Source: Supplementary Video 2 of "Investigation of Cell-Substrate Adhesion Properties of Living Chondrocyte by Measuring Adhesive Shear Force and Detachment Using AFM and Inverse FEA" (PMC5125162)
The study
The authors push sideways on single living human primary chondrocytes (passage 1-2, from knee surgery patients) with an atomic force microscope (AFM) cantilever, after the cells have been seeded on plastic Petri dishes for 3, 6 or 24 hours, and compare the measurements with computer models.

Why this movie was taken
Videos 1 to 3 together document the AFM lateral-force experiment. This is probably the 6-hour case, judging only by order; neither caption nor frames state the seeding time. It is a single light-microscope view with no fluorescent marker described, so colours report nothing. In the method, the cantilever is moved quickly to the middle of a cell during contact-mode scanning and applies the force in one scan line, at a stated scan speed of 50 µm/s. No clock or scale bar is visible in the supplied frames; frame interval and pixel size are not given.

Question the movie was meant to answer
How does a living chondrocyte attached to a dish respond when an AFM cantilever pushes it sideways?

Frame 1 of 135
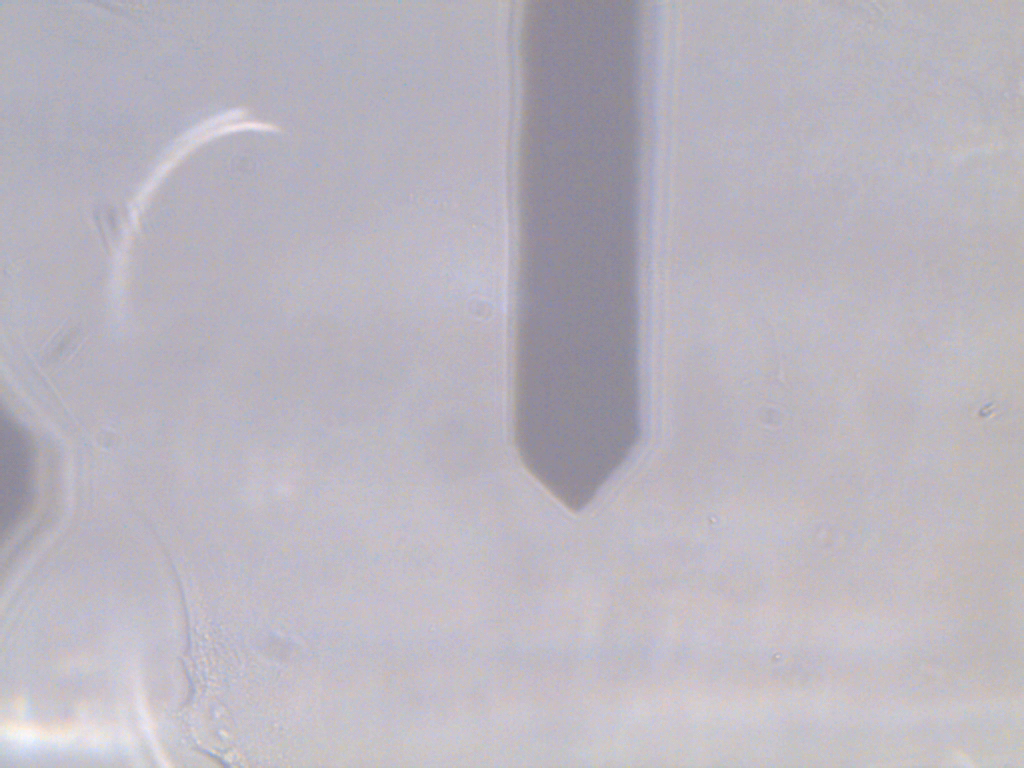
Chondrocytes in cartilage sit in a collagen and proteoglycan matrix, gripping it through integrins and a pericellular coat. Here they must instead hold on to the floor of a plastic dish. In adherent cells generally, integrins bind proteins adsorbed on the plastic, cluster into adhesions and couple through talin and vinculin to actin, while the cell spreads from a sphere into a flatter shape over hours. The AFM cantilever will test that hold: a sideways push first deforms the cortex, cytoplasm and nucleus, then loads the adhesions, and the cell yields either by stretching or by losing its bonds to the dish. Longer seeding should generally mean more contact area and stronger linkage.

At this point no cell is visibly under load. The clearest cell material is a granular patch with a thin, irregular margin at the edge of the field, probably a flattened, attached cell whose granules are vesicles or other organelles. The target probably lies mostly hidden under the opaque cantilever. Two very faint edges stand out beyond the probe's sides: a thin beaded line on one flank and, on the other, a short curved line ending in a small knob. If they are opposite margins of one cell, it has spread to more than three cantilever widths and is too thin to give much contrast without a label. Neither edge bends toward the probe, so this frame serves as the baseline before any visible response.

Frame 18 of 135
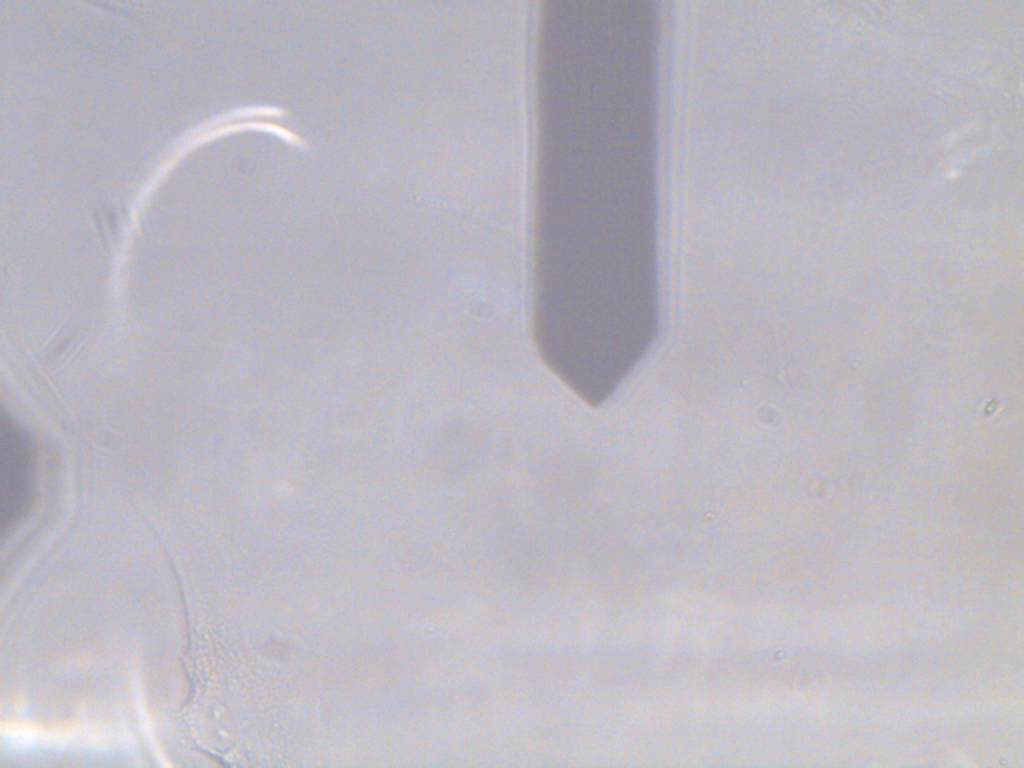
The chondrocytes still show no mechanical response, probably because the cantilever is only being positioned. It draws back gradually along its own length with a slight sideways drift, and no cell stretches, tethers or follows it. A cell bonded to it would be expected to deform along the direction of travel, so nothing visible suggests that such a bond has formed.

The faint edges on the probe's two flanks, the beaded line and the knobbed curve, keep their shape and place although the tip has moved back by most of a cantilever width. They therefore belong to something attached to the dish, not to the probe, and fit the resting margins of a thin, spread cell. The granular neighbour at the edge of the field also keeps its margin, which fits adhesions carrying only their own actomyosin tension, though it lies too far from the probe for this to test its grip.

The retreating tip has uncovered no cell body or nucleus so far. If the two edges do bound one cell, its thicker part is probably still under the shaft, ahead of the tip's present position.

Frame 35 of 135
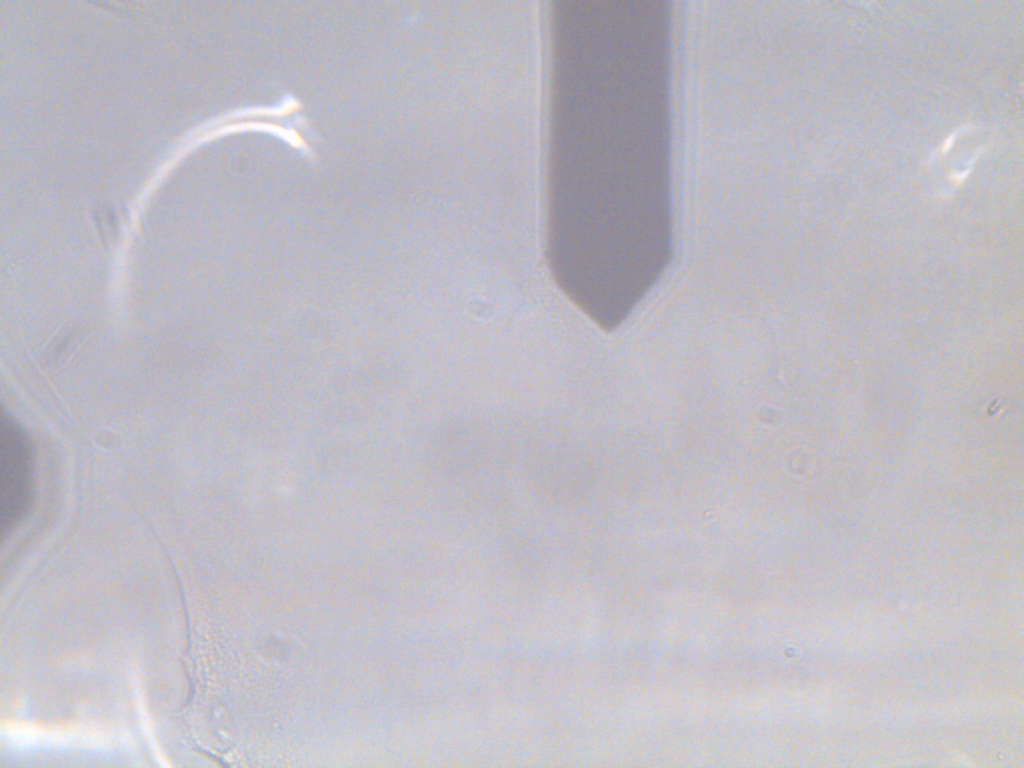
The chondrocytes remain mechanically unchallenged as the cantilever keeps withdrawing along its axis. No cell margin bends, stretches or trails behind the tip, and the faint edges on both of the probe's flanks stay where they were, so there is still no sign of a bond between cell and probe.

The granular neighbour keeps its outline and position, while a small ring-shaped particle in the medium drifts steadily in the direction the cantilever is moving. That contrast fits a cell anchored to the dish. However, gentle flow loads adhesions far less than a direct push would, so it says little about their strength.

Beside the cantilever's shoulder, a very faint grainy texture emerges and also stays put as the probe slides past. It lies between the two flank edges, so it is probably cytoplasm of the same spread cell continuing under the shaft, although the contrast is weak. The probe then seems to be passing above the cell without loading it.

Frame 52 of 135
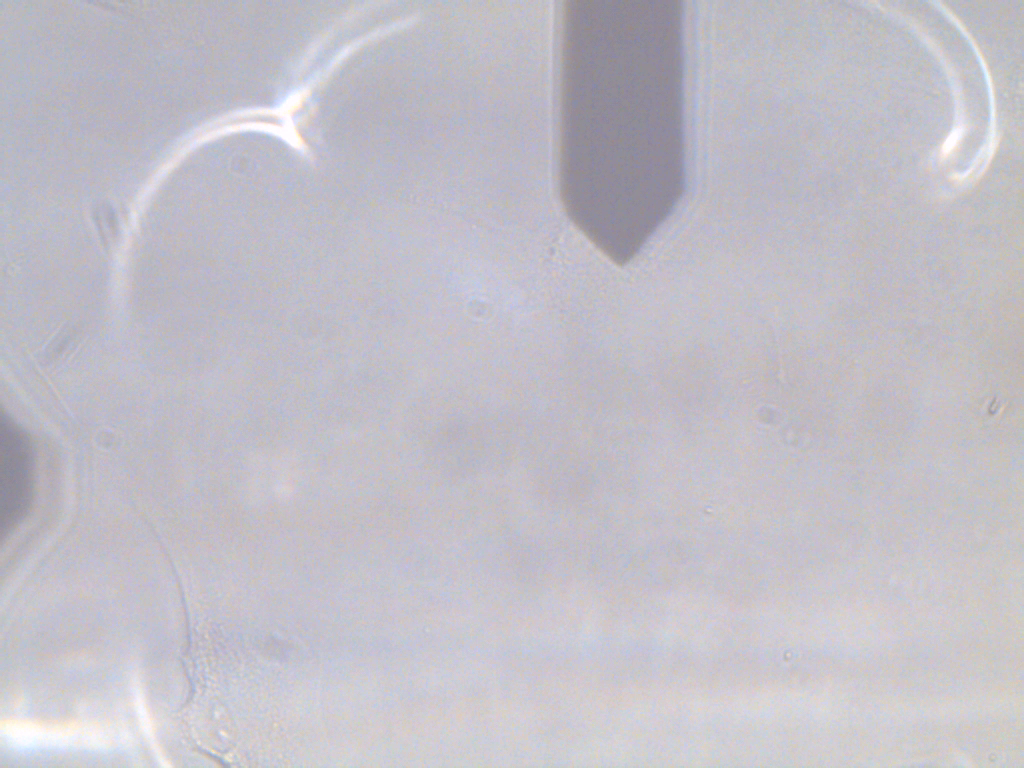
The flattened chondrocyte beneath the cantilever is now partly exposed. Fine granules and a small cluster of darker ones emerge beside and just ahead of the tip, and the beaded edge on that flank runs up to them, as a cell's own margin would. The texture resembles that of the granular neighbour, so the granules are probably vesicles and other organelles in thin cytoplasm.

The exposed granules hold their place on the dish while the probe slides steadily past, with no stretching or trailing material, and both flank margins are still undistorted. The cell therefore shows no sign of being bonded to the probe or loaded by it. The simplest explanation is that the cantilever is still above the cell, being positioned for the push. Resistance by strong adhesions is less likely, because firm contact should still deform the soft cell body.

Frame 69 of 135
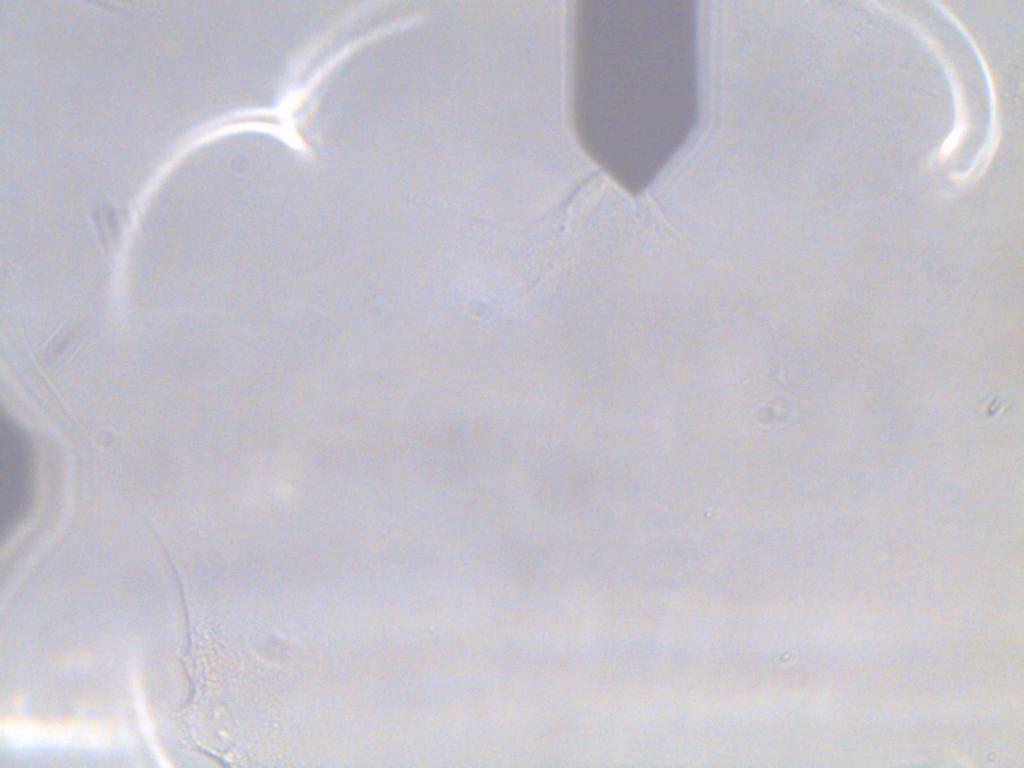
The chondrocyte beneath the probe is now under load and stretching, with its trailing side still held to the dish. Soon after this interval begins, the granules that had stayed still start to follow the tip. Fine lines appear at the tip's flanks, then lengthen and straighten into a fan converging on it. The dark granule cluster shifts the same way but less far than the tip, while the far ends of both flank margins stay exactly where they rested. That graded displacement suggests deformation, not merely the uncovering of old folds. The lines are probably tensed membrane and cortical folds, perhaps with retraction fibres, carrying force through actin to integrin adhesions at the cell's sides and rear.

The stretch grows gradually with no sudden recoil, so no abrupt detachment is visible, although some bonds may already be slipping or breaking unseen. Pushing by a tip hidden under the cantilever and adhesion to the probe would both draw the cell this way; the frames cannot separate them. The probe's travel, which passed over the cell without effect while the granules stayed still, has become the loading stroke.

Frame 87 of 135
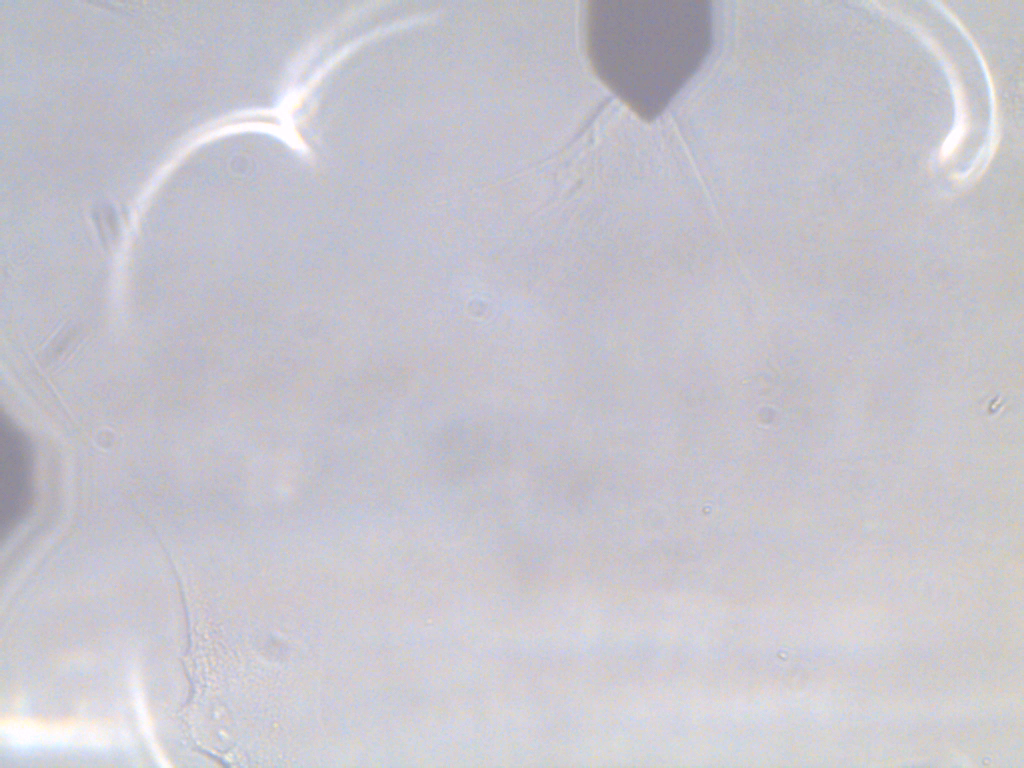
The chondrocyte is being drawn out further, and its margins now begin to come off the dish, one flank well before the other. The knobbed fold at the tip's flank moves nearly as far as the tip, unlike the lagging granules earlier, so much of the deformation has probably shifted into the region behind it.

On that flank the beaded margin, still in place at the start, bends toward the tip, straightens and fades from its resting line over roughly frames 71 to 87. It gives way bit by bit, as expected if a row of small adhesions peels one after another, each passing its load to the next.

On the other flank, a short line becomes a long, straight strand. It lengthens more than the tip advances, because more and more of the cell's edge is being pulled straight. By about frame 84 it runs on faintly into the curved margin, whose small knob still sits at its resting place, so that far end was probably the last strong hold on this side. In the interval's final frame the knob and curve are gone from that place. The anchor has evidently let go, abruptly compared with the slow peeling opposite. Whether integrins, their actin linkages or the membrane failed is not visible.

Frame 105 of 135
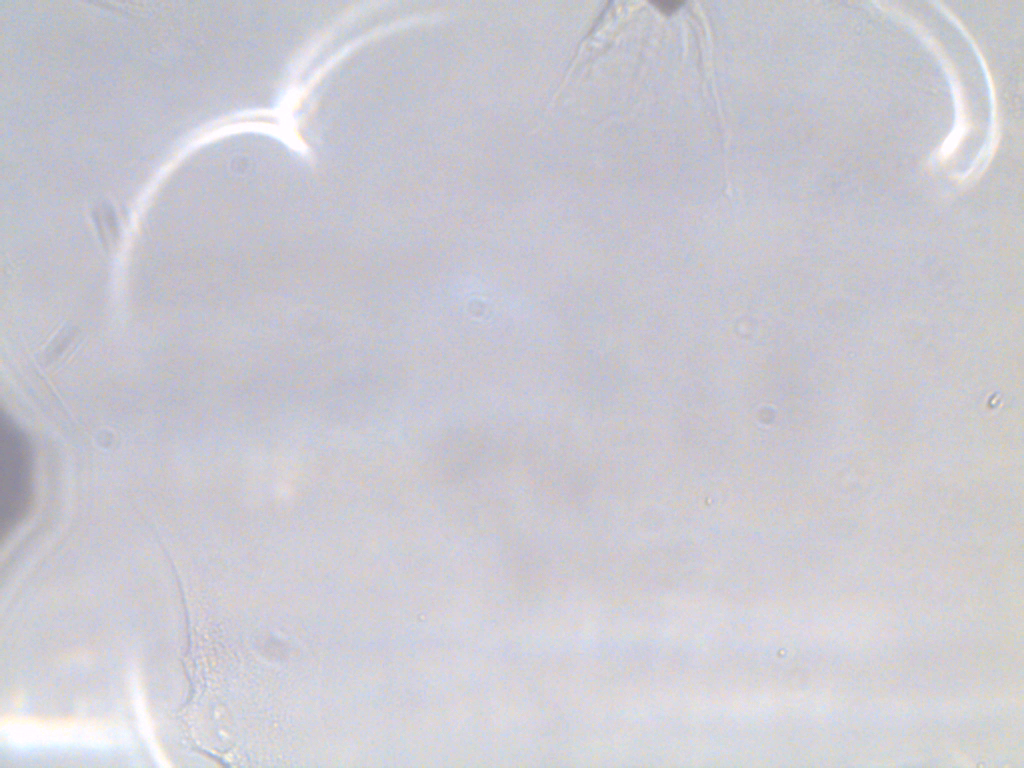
The chondrocyte's rear has now lost its visible hold on the dish, and the cell is being towed behind the probe. Just after the release the freed strand springs forward: from its last anchored position its end covers about twice the probe's own advance in three frames. Towing alone cannot do that, so the stretched margin is giving back stored elastic strain. Afterwards the strand's end follows the tip at about the same pace or a little faster, and the strand shortens and bends slightly as its tension falls.

The strand's free end carries a small knob like the one at the end of the resting margin. It is probably the same structure, an adhesive end or thickening of the margin torn off the dish, rather than membrane that balled up after recoil. A small fragment trails a short way behind it, perhaps on a thread of membrane.

On the other flank, the already peeled margin swings in and draws forward early on, narrowing the fan. Between the flanks the granular sheet follows with a wrinkled, free rear edge that converges on the probe, so the adhesions under the visible rear have failed too. With the front leaving view, complete detachment is likely but unproven.

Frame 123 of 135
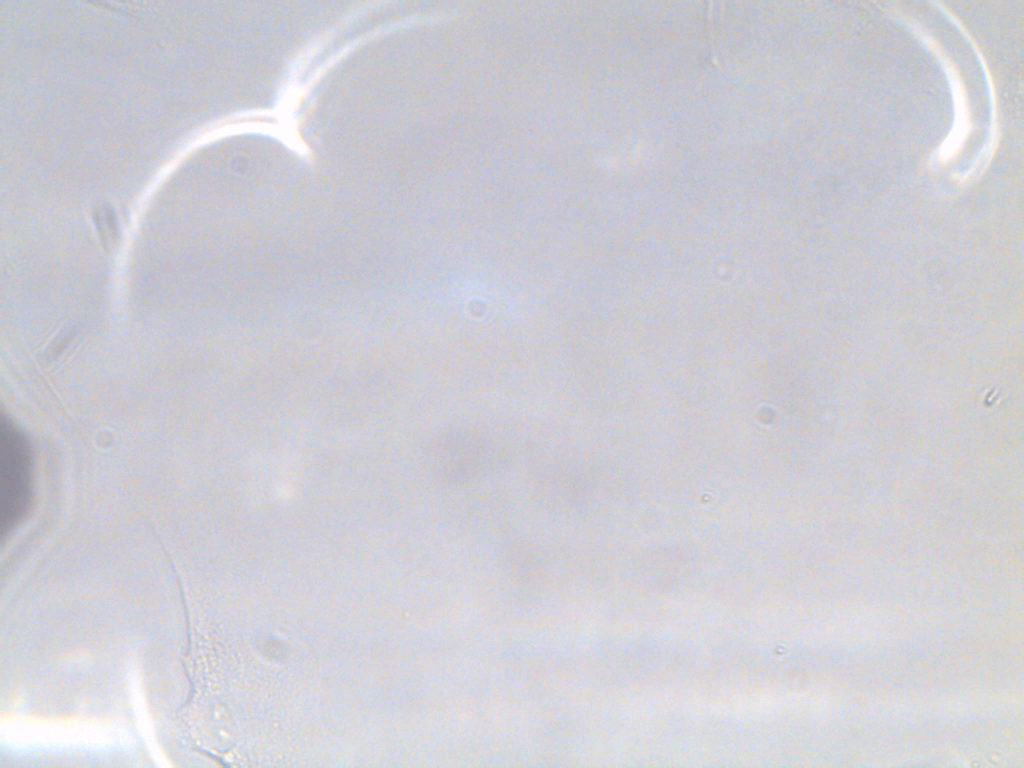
The chondrocyte's detached rear follows the probe out of view. The wrinkled granular sheet goes first, its free rear edge crossing the field boundary by about frame 113, and only the knobbed strand remains. The sheet leaves as one piece with no lines tying it back to the dish, so no surviving anchors are seen in this part of the cell.

The strand moves forward quickly at first, slows over the middle of the interval and barely creeps by the end. The probe may have reached the end of its stroke, leaving the viscoelastic cortex to shorten slowly; surviving bonds catching the tail could also slow it, and the hidden front prevents a decision. The small fragment keeps trailing the knob at a nearly constant distance, as it would if a thin membrane thread joined them.

The faint ring-shaped particle behind the strand moves the same way and also slows. It was already drifting in this direction before the cell was loaded, so it is carried by fluid and is not tied to the cell. Shared slowing therefore favours a slowing drive over a snagged bond, although uneven frame timing could contribute.

The track behind the cell shows no clear remnant, though thin membrane or adhesion proteins could remain unseen. The unpushed neighbour keeps its margin, so the loss of hold is local to the loaded cell.

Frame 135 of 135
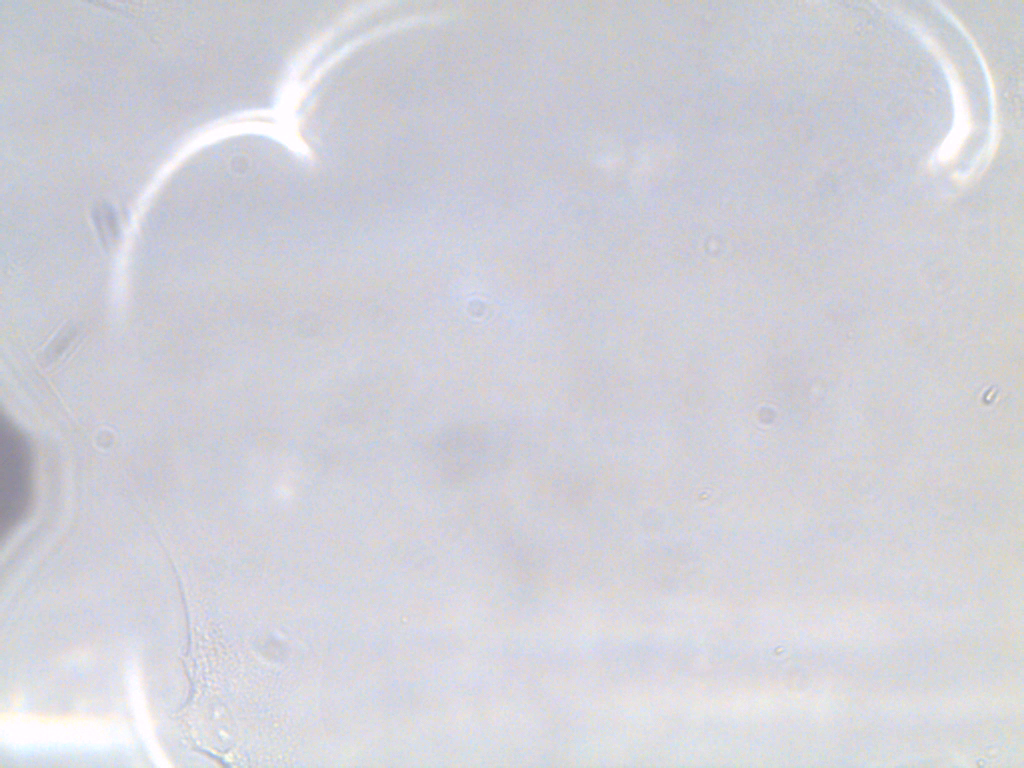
The loaded chondrocyte's last visible part, the knobbed strand, moves out of view about three-quarters of the way through this interval. It no longer creeps but picks up pace again before it leaves, so its rear had paused and was not firmly caught. Bonds strong enough to halt the tail now look less likely. The hidden front leaves open whether the probe resumes pulling it or the stretched cortex is still shortening.

The ring-shaped particle almost stops and then also speeds up, and keeps drifting the same way after the strand has gone. A shared pause and restart points to a common cause, either probe and fluid moving together or uneven spacing of the frames, rather than to bonds gripping and releasing the cell.

No recognizable cell body or torn margin remains along the track, which fits detachment of the visible rear without proving that the whole cell came free. The granular neighbour stays attached. Overall, the pushed chondrocyte stretched, one flank peeled gradually, the other let go abruptly, and the cell followed the probe; the movie cannot show which molecular link broke.

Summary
An attached chondrocyte resists a sideways push by passing force from its membrane and actin cortex to integrin adhesions on the dish. In other work, blocking integrins sharply lowered the force with which human chondrocytes hold their own matrix (PMC8468569). The cell can deform while those bonds hold, and follows the probe once they fail. Times are frame numbers, because the frame interval is unknown and the steps between frames are uneven.

From the first frame, two faint edges beside the cantilever probably mark the flanks of one thin cell, spread over more than three cantilever widths. Through frame 52 they and the granules exposed near the tip stay still, so the probe passes without loading the cell. By frame 69 tensed folds converge on the tip and the granules lag behind it, so the cell is stretching against its adhesions. From about frame 71 one flank's margin peels away gradually. The other flank is pulled into a long strand whose knobbed far end holds through frame 86, then lets go and springs forward. By frame 105 the rear is being towed with a free, wrinkled edge. The sheet leaves view by about frame 113 and the strand by frame 133. The unpushed granular neighbour keeps its margin throughout.

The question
The movie answers this mostly. The loaded chondrocyte first stretches and folds while its margins hold (about frames 53 to 70), then its adhesions fail in sequence, gradually on one flank and abruptly on the other (about frames 71 to 87), and the cell follows the probe. Recoil is visible at the last anchor: the freed end covers about twice the probe's advance over frames 86 to 89. No whole-cell recoil is seen. Frames 105 to 135 support detachment of the visible rear, with no recognizable cell left along the track. Complete detachment remains likely but unproven, because the cell's front is hidden and then leaves view. Two companion movies show other cells drawn into similar folds and then towed away. The movie gives no force, cannot separate pushing from adhesion to the probe, and alone cannot show how seeding time matters.

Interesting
First, the two flanks fail differently: one margin peels over some fifteen frames while the other holds at its far end and then lets go within a frame or so. Adhesions may be unevenly distributed, although off-centre loading could do the same. I am fairly sure of the asymmetry, less of its cause. Imaging labelled paxillin and actin while pushing from opposite directions would test it.

Second, the released strand ends in a knob, and the resting margin already had one at its anchored end. It is probably the same structure, an adhesive end or thickening of the margin, and a small fragment trailing behind it may hang on a membrane thread. I am confident that the far end let go, but unsure what the knob is. Membrane, actin and paxillin labels, with or without actin disruption, could tell.

Third, the track looks clean although the cell was spread, and both resting margins vanish from it. Bonds may have failed mainly outside the cell, or left membrane and integrins too thin to see. Confidence is low, since unlabelled contrast is poor. Staining the track for integrin, membrane and fibronectin, or total internal reflection imaging during the push, would show where the break occurs.

